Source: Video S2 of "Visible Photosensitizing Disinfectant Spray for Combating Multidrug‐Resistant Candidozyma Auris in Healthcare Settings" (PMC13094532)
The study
The authors made TB, a positively charged photosensitizer with a boronic acid group meant to bind polysaccharides. It produces reactive oxygen species under white light. They test it on the fungal pathogen Candidozyma (Candida) auris, as single cells and as biofilms.

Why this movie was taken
It is one of four conditions (PBS or TB, each in the dark or under white light) in an assay of cell movement on a dish surface. By its file name, this is TB in the dark; no label in the frames confirms the treatment. Log-phase cells in Spider medium were placed in FBS-coated confocal dishes with TB (2 µM in the methods) at 37°C for 15 min, kept dark for 20 min, mixed, then filmed at once for 5 min. Single grey panel; the coloured outlines and crosses appear to be the NIS-Elements tracking overlay, not fluorescence, and the paper does not explain the colours. Frame interval not stated. Scale bar 10 µm.

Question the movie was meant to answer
How much, and in what way, do individual C. auris cells move on the dish surface after TB treatment without light?

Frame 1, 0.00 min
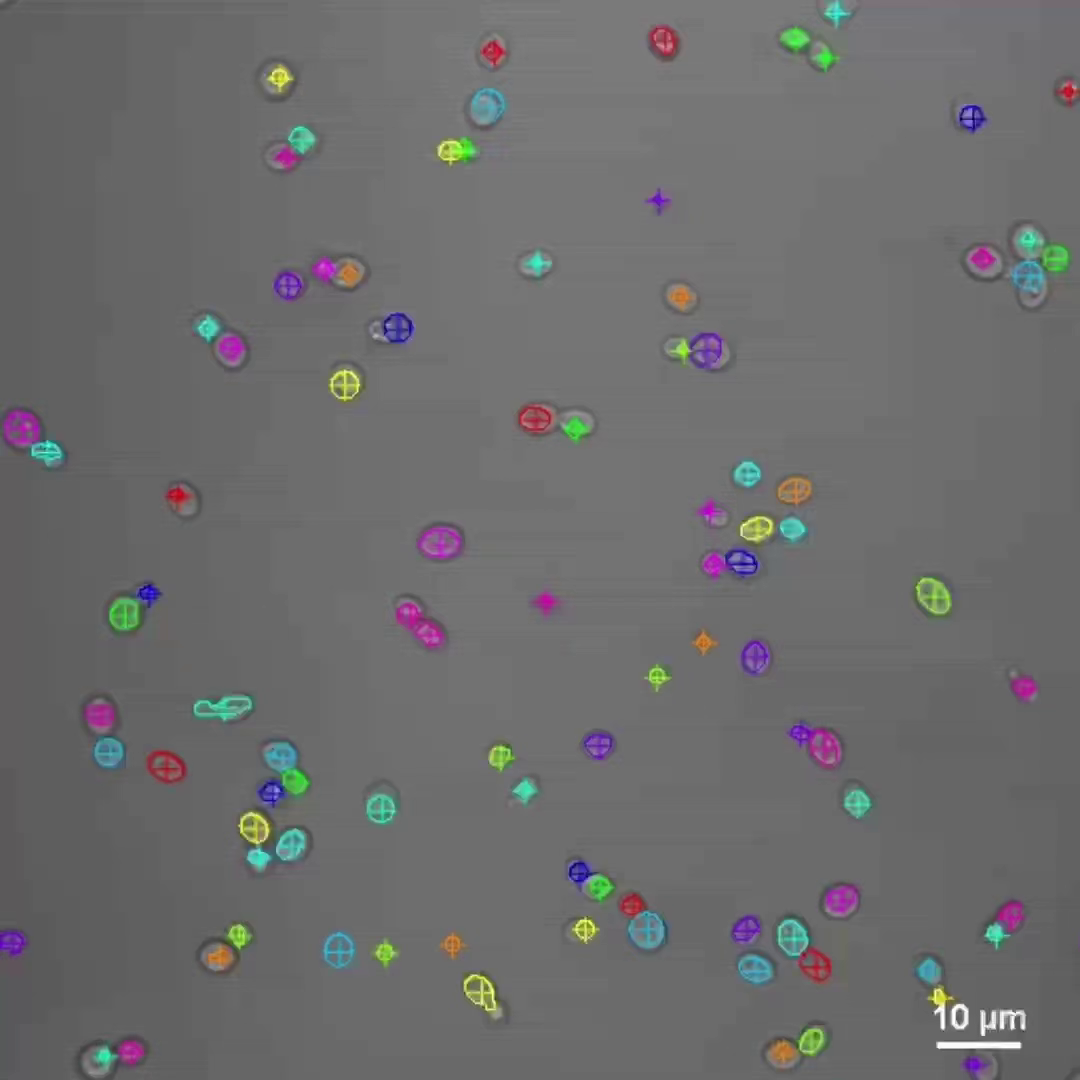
The system is a sparse population of *Candidozyma auris* yeast lying on serum-coated glass. Each cell is an ovoid enclosed by a rigid inner wall of chitin and β-glucan with outer mannan fibrils (PMC12238410). It has no flagella and cannot crawl, so any displacement should come from Brownian jostling, fluid drift, or rocking about an attachment point. What resists that motion is adhesion: in other work, C. auris surface proteins such as Scf1 and the Als-family protein Als4112 promote adhesion to polymer surfaces or skin, and Scf1 is also required for biofilm formation (PMC13059754). TB, positively charged and carrying a boronic acid, is meant to bind wall polysaccharides, so it could change adhesion even without light. With little light-driven ROS expected in the dark, this condition tests binding alone.

At the start, the cells are dispersed singles, pairs and a few loose groups, mostly about 3–5 µm long, with no hyphae. Many pairs join a larger and a smaller cell, consistent with log-phase budding, though some may simply be touching; the one long, narrow outline is probably two adjoining cells tracked as one. Several track marks, including three at lower left-centre, lie on glass where no cell is visible, so marks cannot be counted as cells. The cells keep smooth, intact contours, with no obvious lysis or mass clumping, but shape alone does not establish viability. Nor can one frame separate anchored cells from merely settled ones; their motion must show that.

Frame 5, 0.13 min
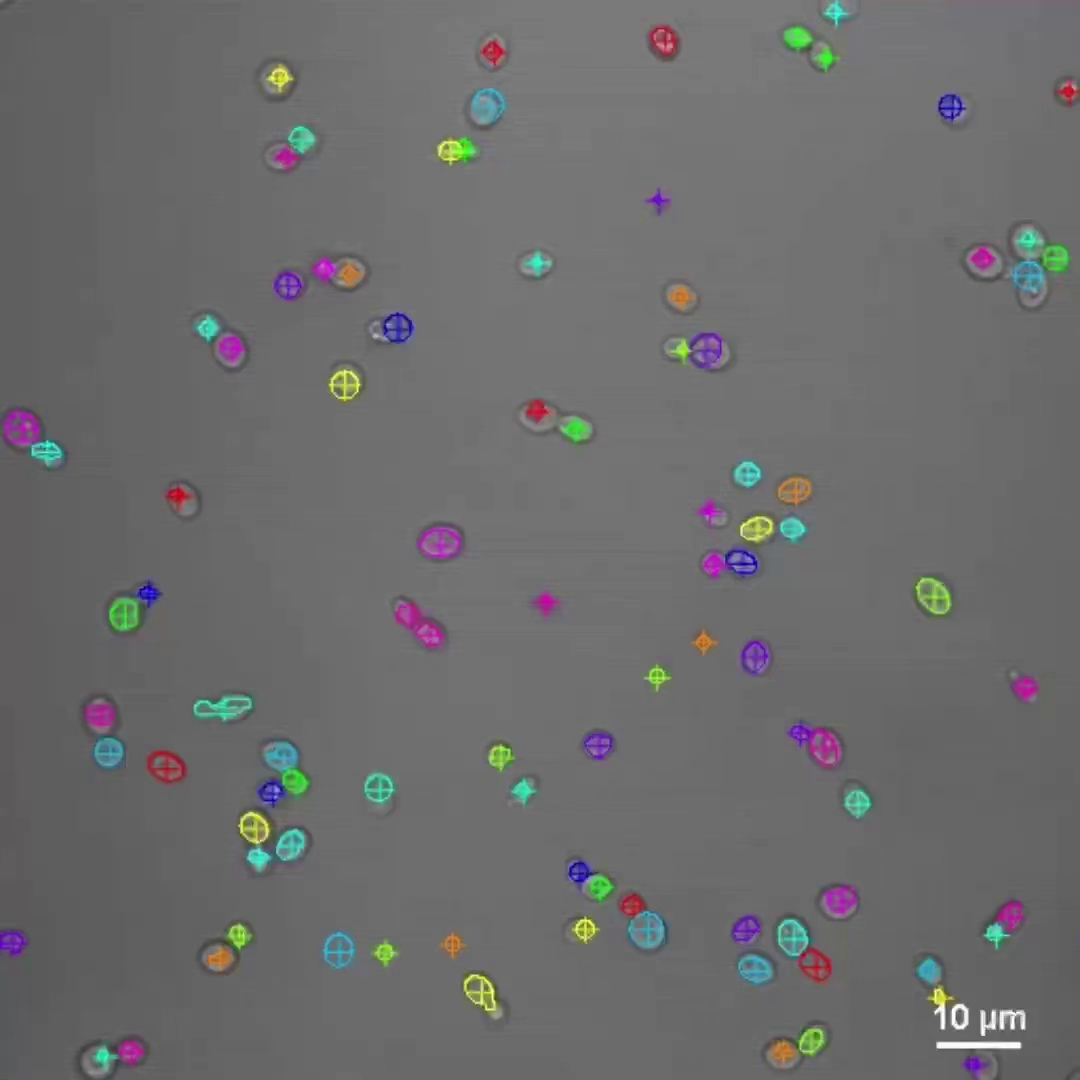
The population is almost motionless, as expected of cells already held by the serum coat, and the clearest real movement is a joined pair rocking. Above centre, the smaller cell of the pair dips by about three quarters of a micrometre while the larger one barely shifts, and the two stay joined. The junction acts as a hinge, so the larger cell is probably stuck to the glass while the smaller one is free to be pushed by thermal motion.

Two other cells, one near the upper right edge and one at lower left-centre, seem at first to have moved because their outlines shift by about 1.5–2.5 µm. The lower left-centre cell itself has not moved: the outline slides from one side of its body to the other. The upper-right cell moves far less than its outline, and may have tipped slightly. Neighbours hold position, which rules out stage drift.

The changes appear together in one step, so speeds cannot be read. The stationary majority is consistent with adhesion, but TB's contribution is unknown without the PBS comparison.

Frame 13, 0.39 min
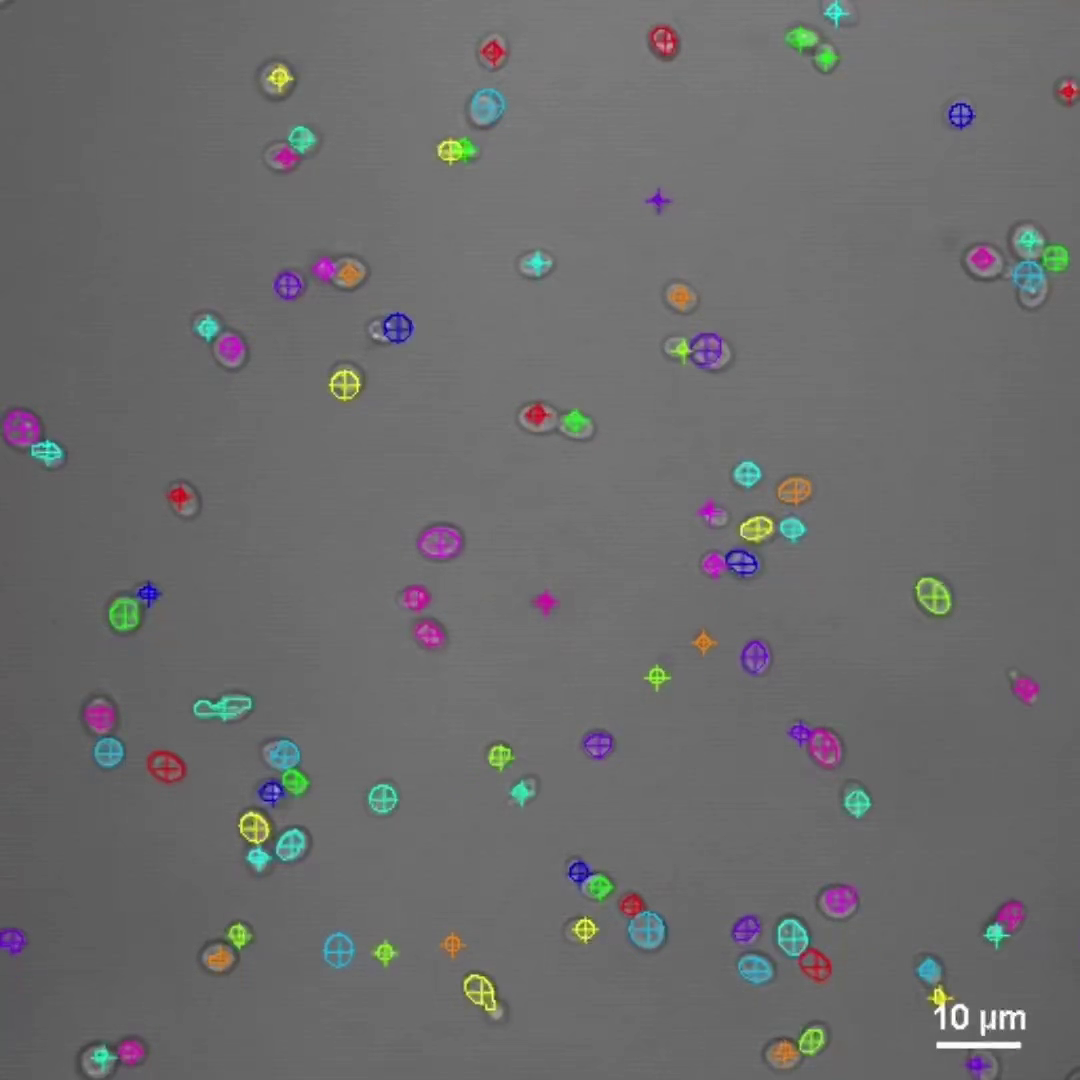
Contact between two cells is lost: in the close pair left of centre, the upper cell shifts about 1.5–2 µm away from its partner, leaving a narrow gap, then stays within about half a micrometre of its new place while the partner hardly moves. Its outline also becomes rounder, so it may have pivoted or tipped on its attachment. This may be a mother and bud whose septum had already been cut, or two neighbours that were only touching; without seeing the septum, I can't call it division. The partner looks anchored, the mover weakly held.

The lower left-centre cell stays put while its outline slides back over it, and the upper-right cell shifts by only a fraction of what its outline does. Their jumping outlines are therefore mainly tracking correction and give little evidence for flow. The pair above centre partly reverses its tilt, supporting rocking.

Most cells remain fixed, so motion is still local and short-range. The changes come in abrupt steps about 8 s apart because the recording refreshes only that often, so faster rocking would be missed.

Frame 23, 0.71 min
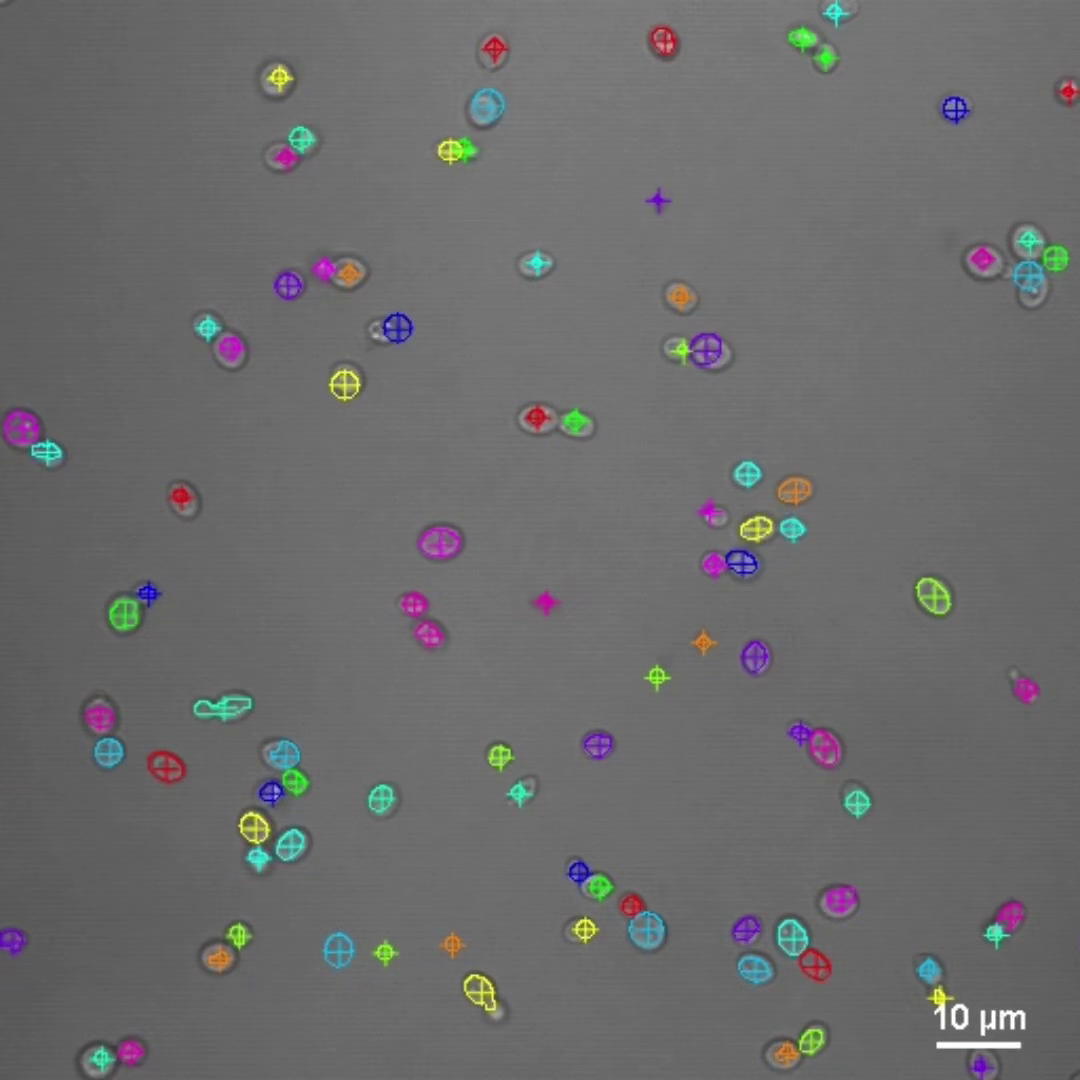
Contact between the two cells left of centre is restored, so the earlier separation was reversible. The upper cell swings back by nearly 1 µm to meet its partner, looking more elongated as it does, then mostly stays there while the partner holds still. This fits a cell hinged on the glass at a small patch of wall, or loosely tethered to its neighbour, and pushed by thermal motion. It argues against my earlier option of division-related separation, though the bond itself is not visible.

The cell near the upper right shifts by up to about 1 µm, probably tipping on its contact. The lower left-centre cell stays where it was; its outline makes a brief excursion and returns without the body following.

An unattached yeast of this size near glass should wander roughly 2 µm by diffusion in these 19 seconds. Most cells move far less, so they are probably adhered rather than just settled. TB without light has not visibly released them, but whether it strengthens their hold needs the PBS control.

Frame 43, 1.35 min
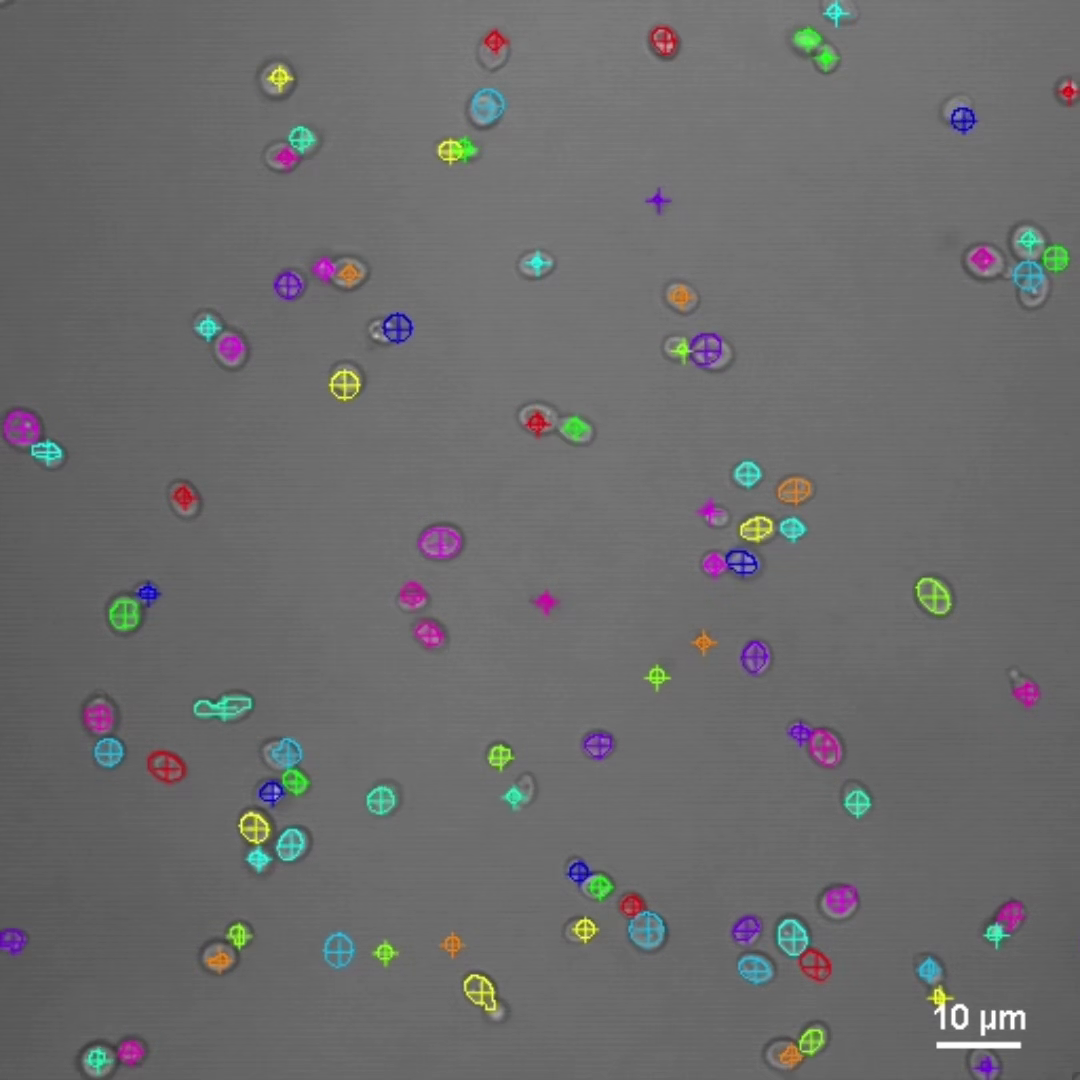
The loosely held cells keep turning and swinging, while most of the population stays anchored. Left of centre, the upper cell of the pair lifts off its partner again by just under 1 µm, so the restored contact was only temporary. The partner stays put, which supports a hinge or short tether.

The clearest new case is a small elongated cell below and right of that pair, with a tiny bright bead at one end that is probably a young bud. Its body turns from diagonal to almost flat, then swings to nearly upright, while its middle stays within about half a micrometre. It is therefore turning about its centre rather than swinging from one end, as a cell would if it merely rested on the glass or was held by one soft spot beneath it. The joined pair above centre also tilts as its smaller cell swings about half a micrometre.

The upper-right cell itself moves only about half a micrometre, although its mark slides 1–1.5 µm off it, so tracked distances overstate motion. Over these 38 seconds free yeast should diffuse about 3 µm, making adhesion of the still majority more convincing.

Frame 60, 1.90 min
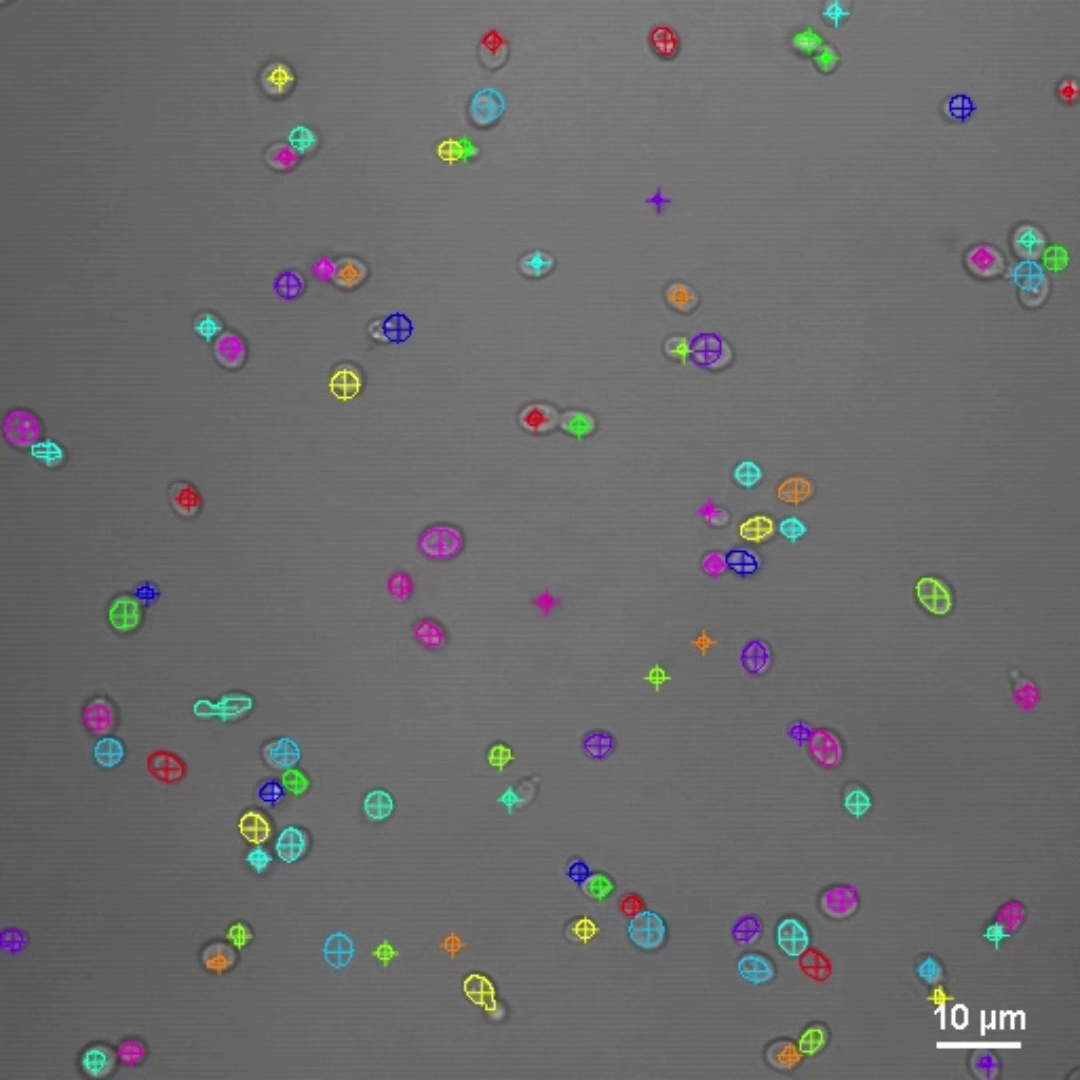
A weakly held cell is being turned almost freely by thermal motion, while most of the population stays fixed. The small elongated cell below and right of the pair left of centre now shows its tiny bud clearly, which makes it a mother with a young bud. Over about half a minute the bud sweeps through well over a quarter turn, always in the same sense, while the middle of the cell stays within about half a micrometre. Rotation with so little travel fits a cell resting on the glass with one soft contact under its middle. A run in one sense this short needs no motor, since free rotational diffusion of so small a cell could produce it.

The upper cell of the close pair stays nearly still, then shifts just over 1 µm further from its unmoving partner in the last step. The clear gap makes a short tether to that neighbour less likely than a weak hold on the glass. The joined pair above centre rocks back toward level.

The lower left-centre cell shifts by half to one micrometre. The upper-right cell tips upright and then flat again with little travel, and its outline moves about 1.5 µm mainly because it re-centres on the body. No anchored cell visibly detaches in the dark.

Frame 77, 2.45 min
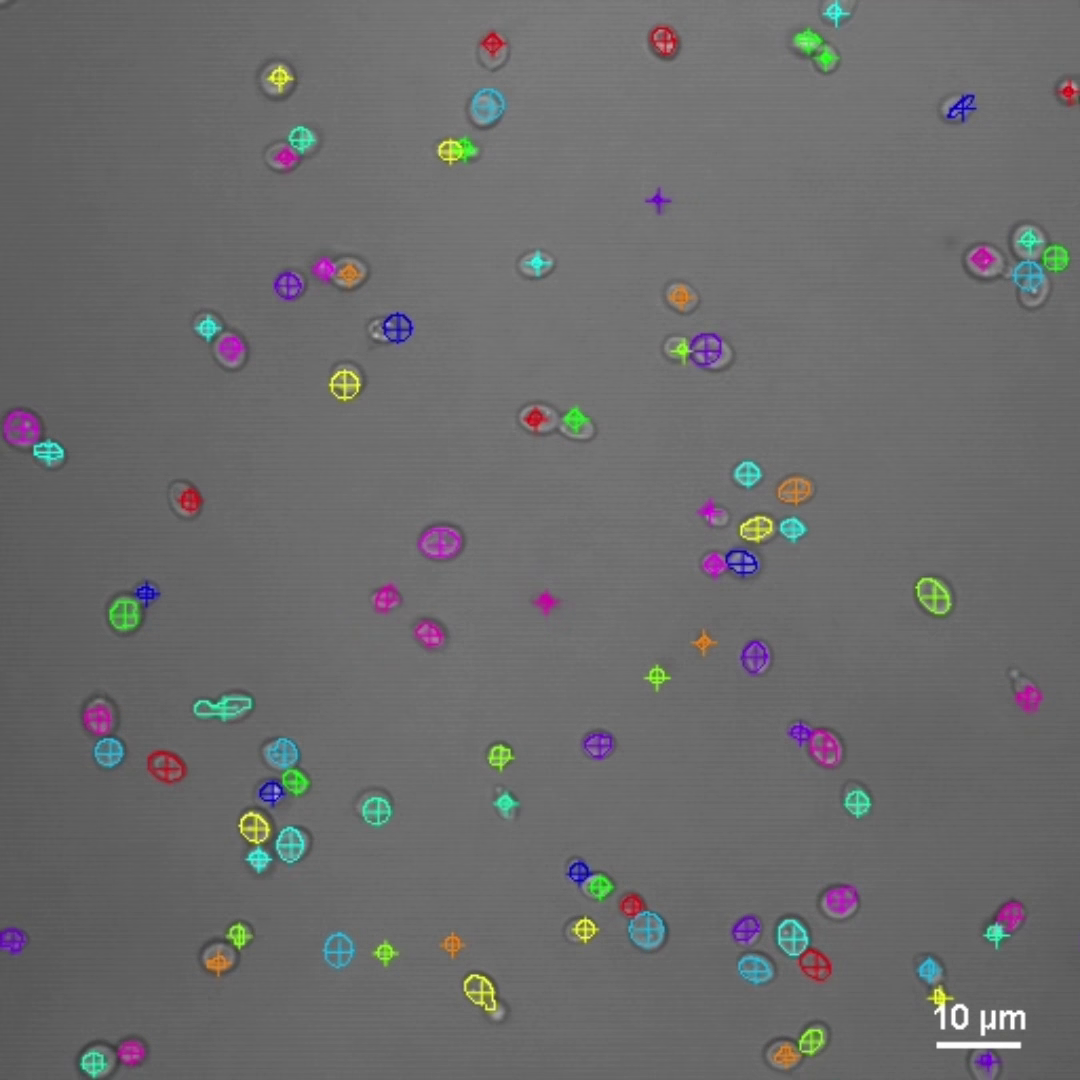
A weakly held yeast lets go of one spot and moves to another. The small elongated mother with its bud first keeps turning in place, from diagonal to upright to nearly flat, with its middle almost fixed. Then, in the last step, its whole body moves about 3 µm, roughly a cell length, with the bud still attached at one end. Free diffusion would typically carry such a cell 1–2 µm in the roughly 8 s between images, so a brief release is enough to explain a hop of this size, though a nudge from flow would help.

Left of centre, the upper cell of the close pair wavers slightly, then jumps nearly 2 µm around its still partner in the same step. It moves in broadly the same direction as the hopping cell, about 27 µm away, so a short local disturbance of the fluid is possible; well-anchored neighbours would not show it. The pair's spacing barely changes, so a loose tether between them or a weak hold on the glass would both fit. In the joined pair above centre, the smaller cell dips by about half a micrometre.

The upper-right outline changes shape without its cell travelling. The majority stays anchored, with no visible detachment.

